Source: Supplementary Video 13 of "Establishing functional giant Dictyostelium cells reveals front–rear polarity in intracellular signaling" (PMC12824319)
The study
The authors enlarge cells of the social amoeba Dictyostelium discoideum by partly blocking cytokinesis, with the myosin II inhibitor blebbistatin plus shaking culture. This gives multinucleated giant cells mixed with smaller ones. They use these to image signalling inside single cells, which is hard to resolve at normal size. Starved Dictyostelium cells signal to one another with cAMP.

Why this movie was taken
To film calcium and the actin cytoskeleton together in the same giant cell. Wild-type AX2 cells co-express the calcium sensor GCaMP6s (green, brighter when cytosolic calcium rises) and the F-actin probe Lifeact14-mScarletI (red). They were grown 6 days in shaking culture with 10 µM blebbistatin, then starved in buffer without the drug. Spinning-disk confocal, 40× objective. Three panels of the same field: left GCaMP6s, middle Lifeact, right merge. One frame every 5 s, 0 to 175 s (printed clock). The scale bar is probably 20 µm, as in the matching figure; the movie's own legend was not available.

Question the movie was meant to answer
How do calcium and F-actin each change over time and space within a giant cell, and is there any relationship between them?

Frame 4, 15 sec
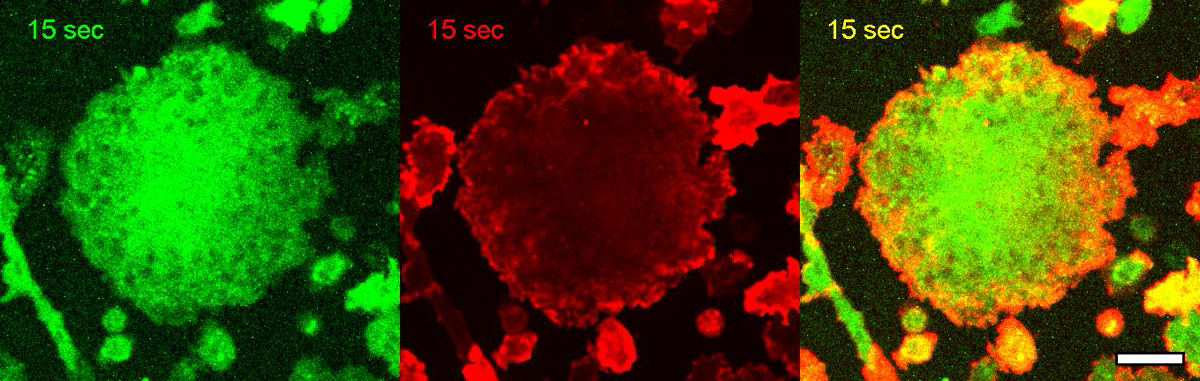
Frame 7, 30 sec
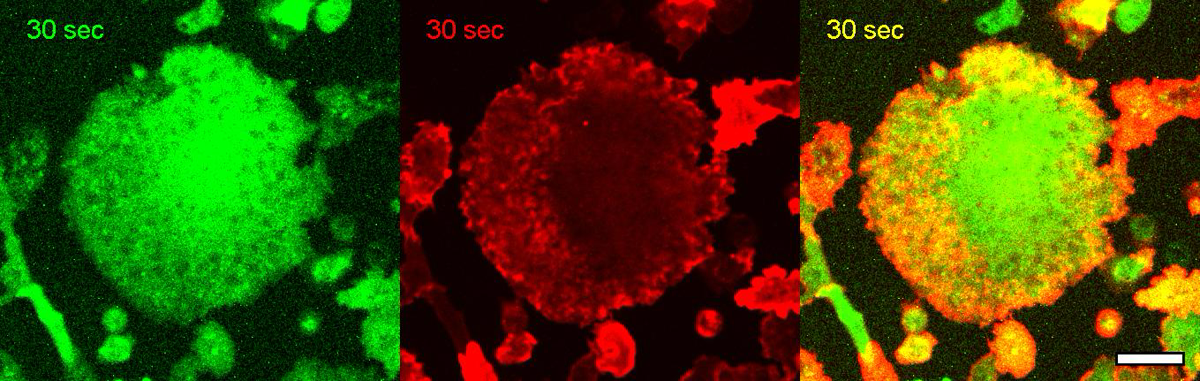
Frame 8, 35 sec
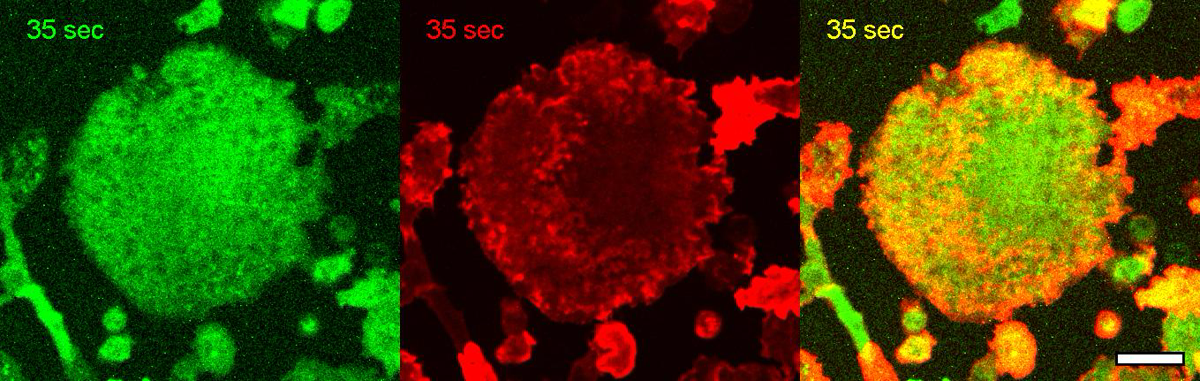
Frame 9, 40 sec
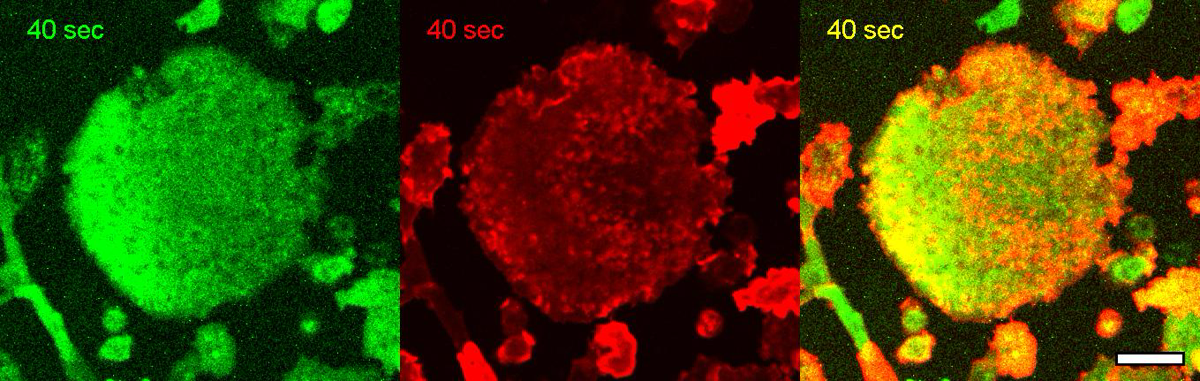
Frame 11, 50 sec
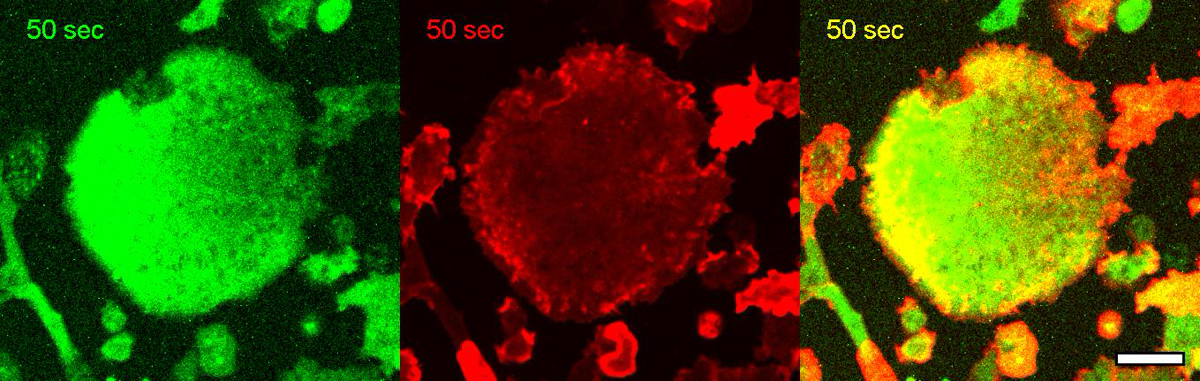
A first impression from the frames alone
A fast F-actin band trails the calcium wave and enters each region about when calcium falls there. Seen: GCaMP6s crosses the cell by about 15-20 s. Lifeact patches appear inside the lower-left margin at 20 s, fill the left third by 30 s, reach mid-cell at 35-40 s and the right interior at 45 s. At 30 s the boundary between patches and patch-free interior lies close to the edge of the still calcium-high zone. The delay from calcium rise to actin is not fixed: short at lower left, long on the right. Established: cAMP can trigger both calcium entry and Arp2/3-driven assembly, and self-organised actin waves are much slower (about 6.5 µm/min, cited in the notes) than this band (about 2 µm/s if the bar is 20 µm). Inference: the band is a local response to a spreading signal, or assembly is released as calcium falls. A normal-sized cell could not resolve this order.

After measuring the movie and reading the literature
Actin band sweeps behind retreating calcium signal
In one giant amoeba, a band of newly assembled actin crossed the cell in about 20 seconds, entering each area near the time the first calcium signal faded there, which the source paper already reports in outline.

Untested first: no movie here abolishes calcium or shows cAMP with actin, and only one cell could be measured. Cause is open.

In that cell calcium rises over most of the interior within a few seconds. A band of small F-actin patches then starts at the left, the front, and crosses to the right: lower left at 25 s, mid-cell at 35-40 s, right interior at 45 s. Red is hardly clipped and no frames repeat.

Actin onset moves at about 2.6 µm/s, against about 0.1 µm/s published for self-organised actin waves. Actin follows the calcium rise in 47 of 47 interior tiles, but the lag ranges from 12 to 30 s. It tracks the first calcium fall better (r 0.82, lag 2.1±3.4 s; block-bootstrap r 0.66-0.91), even with position removed. The first reader's observation stands, except that calcium does not clearly cross as a wave.

'Release as calcium falls' is weaker. Actin precedes half-fall in 14 of 47 tiles, and the calcium left at actin entry drops from 66% at the left to 17% at the right. This trend holds in the 11 less-clipped tiles (6-73%, r -0.96). Against my reading, absolute thresholds give a slope near 1.1, and green clipping, sensor decay and 5 s frames blur all fall times. Exclusion is strong at 25-35 s and gone at 40 s. In the second published cell, by eye, actin enters a front with little earlier calcium and overlaps green cytoplasm.

The second calcium rise follows actin in 43 of 43 tiles, but shuffling gives 96%, and it follows the first calcium fall more tightly (SD 1.35 s) than it follows actin (2.55 s). The data do not single out actin as its trigger.

I prefer two outputs of one spreading signal with position-dependent delays, plus some local coupling, at about even odds. Neighbours showed no ordered sweep, and Video 15 did not reproduce the speed.

The finding is in the source paper: the text describes overlap of calcium fall with the actin wave and mutual exclusion, Fig. 7 plots both, and the video legend says actin follows the calcium reduction. Elsewhere, Drosophila eggs show an actin wavefront that follows and depends on a calcium wave, over minutes. What is left is a band speed, a lag map and a variable calcium level at actin entry, in one cell.

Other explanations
1. Falling calcium releases actin assembly (about 0.2). For: r 0.82, antiphase at 25-35 s, partial r 0.72. Against: no single calcium level at actin entry; actin precedes half-fall in 14 of 47 tiles; overlap in Supplementary Fig. 14. Clipping, sensor decay and 5 s sampling limit the test; not excluded.

2. Actin lowers calcium or prepares its second phase, as in the authors' feedback loop (about 0.15). For: partial r between actin and second rise 0.76, and 0.50 after also removing the first fall. Against: the second rise is tied more tightly to the first calcium fall than to actin; 43 of 43 order is expected by chance; actin comes after half-fall in 33 of 47 tiles.

3. Ordinary self-organised actin wave (about 0.05): published speed is about 0.1 µm/s, some 25-fold slower.

4. Artefact (about 0.01): red is hardly clipped, and discrete patches cross the cell in order while red and green differ in direction and time.

Remaining probability: mixtures of these.

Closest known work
PMC12824319 (source, opened): the same event in the same cell; only the band speed, tile lag map and residual calcium level are added here.

PMC7044060 (opened): nearest other paper. In Drosophila egg activation an F-actin wavefront follows the calcium wave by 103 s on average, with similar speed and direction, and depends on it. Same: calcium first, actin wave second. Differs: organism, minutes not seconds, and co-travelling rather than unequal speeds.

PMC2851664 (opened): self-organised Dictyostelium actin waves, about 0.1 µm/s, no calcium.

PMC8942472 (opened): actin/PIP3 waves in electrofused giant Dictyostelium; no calcium probe in the passages read. It cites Lange et al. 2016 on oversized cells, which I did not open.

PMC13696953 (opened): cAMP-evoked GCaMP3 transient peaking at about 12 s; no spatial actin comparison in the passages read.

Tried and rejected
Actin as the best predictor of the second calcium rise: rejected. The lag SD (2.55 s) is smaller than that of actin after first fall (3.2 s), but the second rise follows the first fall with SD 1.35 s, and the 43 of 43 order is 96% by shuffling.

Neighbours as a readout of a passing cAMP wave: no ordered response; segments merged, saturated, or clock text.

Video 15 speed: median 0.15-0.30 and 90th percentile up to 0.96 µm/s (30-40 s); this does not reproduce 2.6 µm/s. The bar is given as 10 µm in the figure legend and 20 µm in the video description, the front is scattered and sampling is 10 s, so I do not use it.

Calcium crossing as a clear left-to-right wave by 15-20 s: not supported; the rise is central and near-synchronous.

Supplementary Fig. 14 was not quantified; its pixels were not available to the script.

